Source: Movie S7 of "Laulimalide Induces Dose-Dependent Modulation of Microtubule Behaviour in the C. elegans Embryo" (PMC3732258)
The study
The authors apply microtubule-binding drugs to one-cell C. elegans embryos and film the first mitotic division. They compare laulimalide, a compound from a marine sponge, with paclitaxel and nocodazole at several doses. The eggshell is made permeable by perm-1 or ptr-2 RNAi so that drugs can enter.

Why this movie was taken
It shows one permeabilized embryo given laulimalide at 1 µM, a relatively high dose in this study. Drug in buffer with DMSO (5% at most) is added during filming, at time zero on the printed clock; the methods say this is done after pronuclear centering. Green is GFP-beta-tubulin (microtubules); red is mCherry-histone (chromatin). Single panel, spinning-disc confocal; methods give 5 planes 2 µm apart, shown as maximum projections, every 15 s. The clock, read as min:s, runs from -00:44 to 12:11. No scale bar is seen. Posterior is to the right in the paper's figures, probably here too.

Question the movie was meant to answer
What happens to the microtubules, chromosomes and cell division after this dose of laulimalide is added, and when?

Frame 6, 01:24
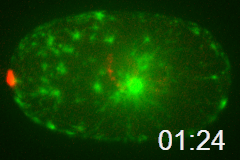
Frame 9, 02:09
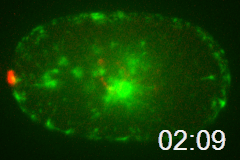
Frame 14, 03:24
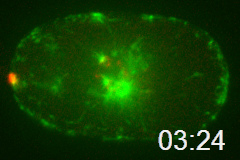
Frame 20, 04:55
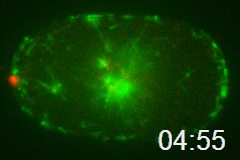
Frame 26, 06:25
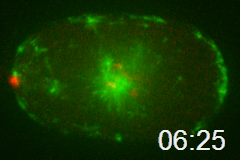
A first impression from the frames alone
A lone acentrosomal tubulin focus creeps inward with its fibre leading, while the anterior focus, whose fibre points to the cortex, hardly moves. Seen: from 01:24 a small GFP-tubulin focus near the posterior pole carries one short fibre pointing toward the cell centre. Read roughly from the sheets, the focus travels inward by about a fifth of egg length by 09:55. It slows as it goes and disappears or defocuses around 07:40-08:55. The larger anterior assembly has a fibre toward the anterior pole at 02:24-02:39 and shifts only about 5% of egg length over the movie. Known: one model of centration has organelle-bound dynein pulling each microtubule in proportion to its length, so an array moves toward its longer fibres. Inference: these two foci may be minimal natural tests of that rule, one free to follow its fibre and one tethered or balanced. Capture by fibres of the central aster or cytoplasmic flow are alternatives. The notes record the drift in pieces but not as one sustained, decelerating movement related to fibre direction.

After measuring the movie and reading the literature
A drug-made microtubule speck drifts towards cell centre
In one worm embryo given a microtubule-stabilising drug, one small microtubule speck with a short tail moves inward by about a quarter of the egg's length in two bouts, and what moves it is untested: its tail's length does not predict its speed, and its heading fits its tail no better than it fits the cell centre.

After 1 µM laulimalide the zygote fills with small microtubule foci. One, near the posterior pole, looks like a comet: a bright dot with a thin fibre on its inner side. It moves 57 px, 26% of egg length, while the egg edge beside it moves about 3 px, so it is not drift. By 09:55 it has gone 20%, as the first reader said.

The movement is not one slowing glide. It travels at 6-8 px/min until about 06:40, nearly stops while dim, then travels at 10.5 px/min between 08:55 and 10:41. Faint dots surround it in the pause, so continuity is likely but unproven. It often carries a second, backward fibre. The anterior assembly hardly moves, but it is a many-fibred star rather than a body on one tether.

The cause is untested: there is no motor perturbation, polarity marker or full-depth imaging. The reader's length-dependent pulling is not supported by the tests possible. Speed shows no relation to fibre length (rho -0.01, n=27 frames), and fibre and travel align in only 1 of 4 segments. Among other foci, movement toward the fibre is near chance in this movie (25 of 46). Two paclitaxel results lean weakly toward it (S6 short windows, S2 tracks), and synthetic comets show that the test misses 1-2 px/min, so a weak effect remains possible.

A shared movement explains part. Early on, tubulin texture around the masked focus moves inward at a similar speed, the main aster moves the same way, and 25 of 33 posterior tracks go inward. But correlations are weak, dark texture does not follow, and anterior tracks show no inward bias (23 of 47), so this is no whole-cell contraction. Later the neighbours slow and the focus does not, so something additional acts. In the last bout its heading matches its fibre better than the aster.

No equivalent was found in 2 of 2 paclitaxel movies with foci, and there is no second movie at this dose. The paper reports and arrows the foci as stabilised tubulin aggregates but neither describes nor plots their travel. The nearest opened paper shows stabilised acentrosomal microtubules clustering by dynein in frog extract. What is left as new is one inward-travelling object in one living zygote: a new example of a known kind, with the specific reading unsupported.

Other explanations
1. Length-dependent organelle-dynein pulling on its own fibre (reader's idea), ~15%. Against: speed does not follow fibre length (rho -0.01, p 0.96, n=27 frames); slow early movement (2.4-2.8 px/min) goes with the 16-22 px fibre readings; travel is 30-50 deg off the fibre in 3 of 4 segments. Across foci, motion toward fibre is 25 of 46 (p 0.66) in S7; short-window mean 0.49 [-0.16,1.08] px/min in S7 and -0.06 [-0.39,0.26] in S2. For: fibre and travel align at f36-43 and the pause coincides with a weak fibre; S6 short-window mean 0.54 [0.01,1.04], 32 of 49 fast windows toward fibre; S2 track test 63 of 104, p 0.04 uncorrected, though its window test is null. Power is low: synthetic comets at 5 px/min along the fibre were found (1.52 [0.30,2.61]), 1-2 px/min were missed. So it is unsupported, not excluded.
2. Capture by fibres of the central aster as sole cause, ~20%. For: heading near the aster for much of the path. Against: I saw no continuous fibre joining them after the first frames; f36-43 heading is 28 deg off.
3. Two objects joined at the pause, or movement in z, ~10%. For: dimming and several dots at f30-36. Against: position continuous within several px and a dot with inner fibre reappears. Five 2-µm planes in projection cannot exclude it.
Other or mixed, ~10%.

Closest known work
Nearest opened: PMC4764591 (opened in passages): taxol-stabilised microtubules in Xenopus extract form asters that coalesce and networks that contract, with dynein end-clustering. Same: stabilised acentrosomal assemblies move together. Differs: extract, paclitaxel, no single short-fibred object. Left as new: one example of such a piece travelling inward in a living C. elegans zygote.
PMC3698173 (opened in passages): model of dynein cargo transport centring centrosomes; simulated centrosomal asters.
PMC10627822 (opened in passages): C. elegans enucleated embryos, dynein-dependent cortical and cytoplasmic pulling; centrosomes, no drug.
PMC7759381 (abstract only): co-movement of asters, organelles and cytoplasm in frog extract.
PMC5552355 (abstract only): dynactin, organelle transport and centration in C. elegans.
PMC4015978 (abstract only): stabilisers give drug-specific asters.
PMC3017145 and PMC3158624, primary papers for the length rule, could not be opened.
PMC3732258 is the source paper (opened).

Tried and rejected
Unguided tracking failed at frame 13; replaced by anchored tracking. Red-channel correlation as independent flow tracer gave near-noise peaks of 0.05-0.1. Dark texture gave near-zero or outward values; it may be static haze, so it neither proves nor rules out flow. Fibre angles for frames 28-35 were left out because only weak, inconsistent rays (230-270 deg) were found. Posterior-edge readings of 192-206 in some frames are dim-edge segmentation errors. The first all-track printout was cut off; rerun in a check. Only the drug-addition step, frames 3-4, stands out in frame differences. Not run: z-resolved tracking, motor or polarity tests (no data).

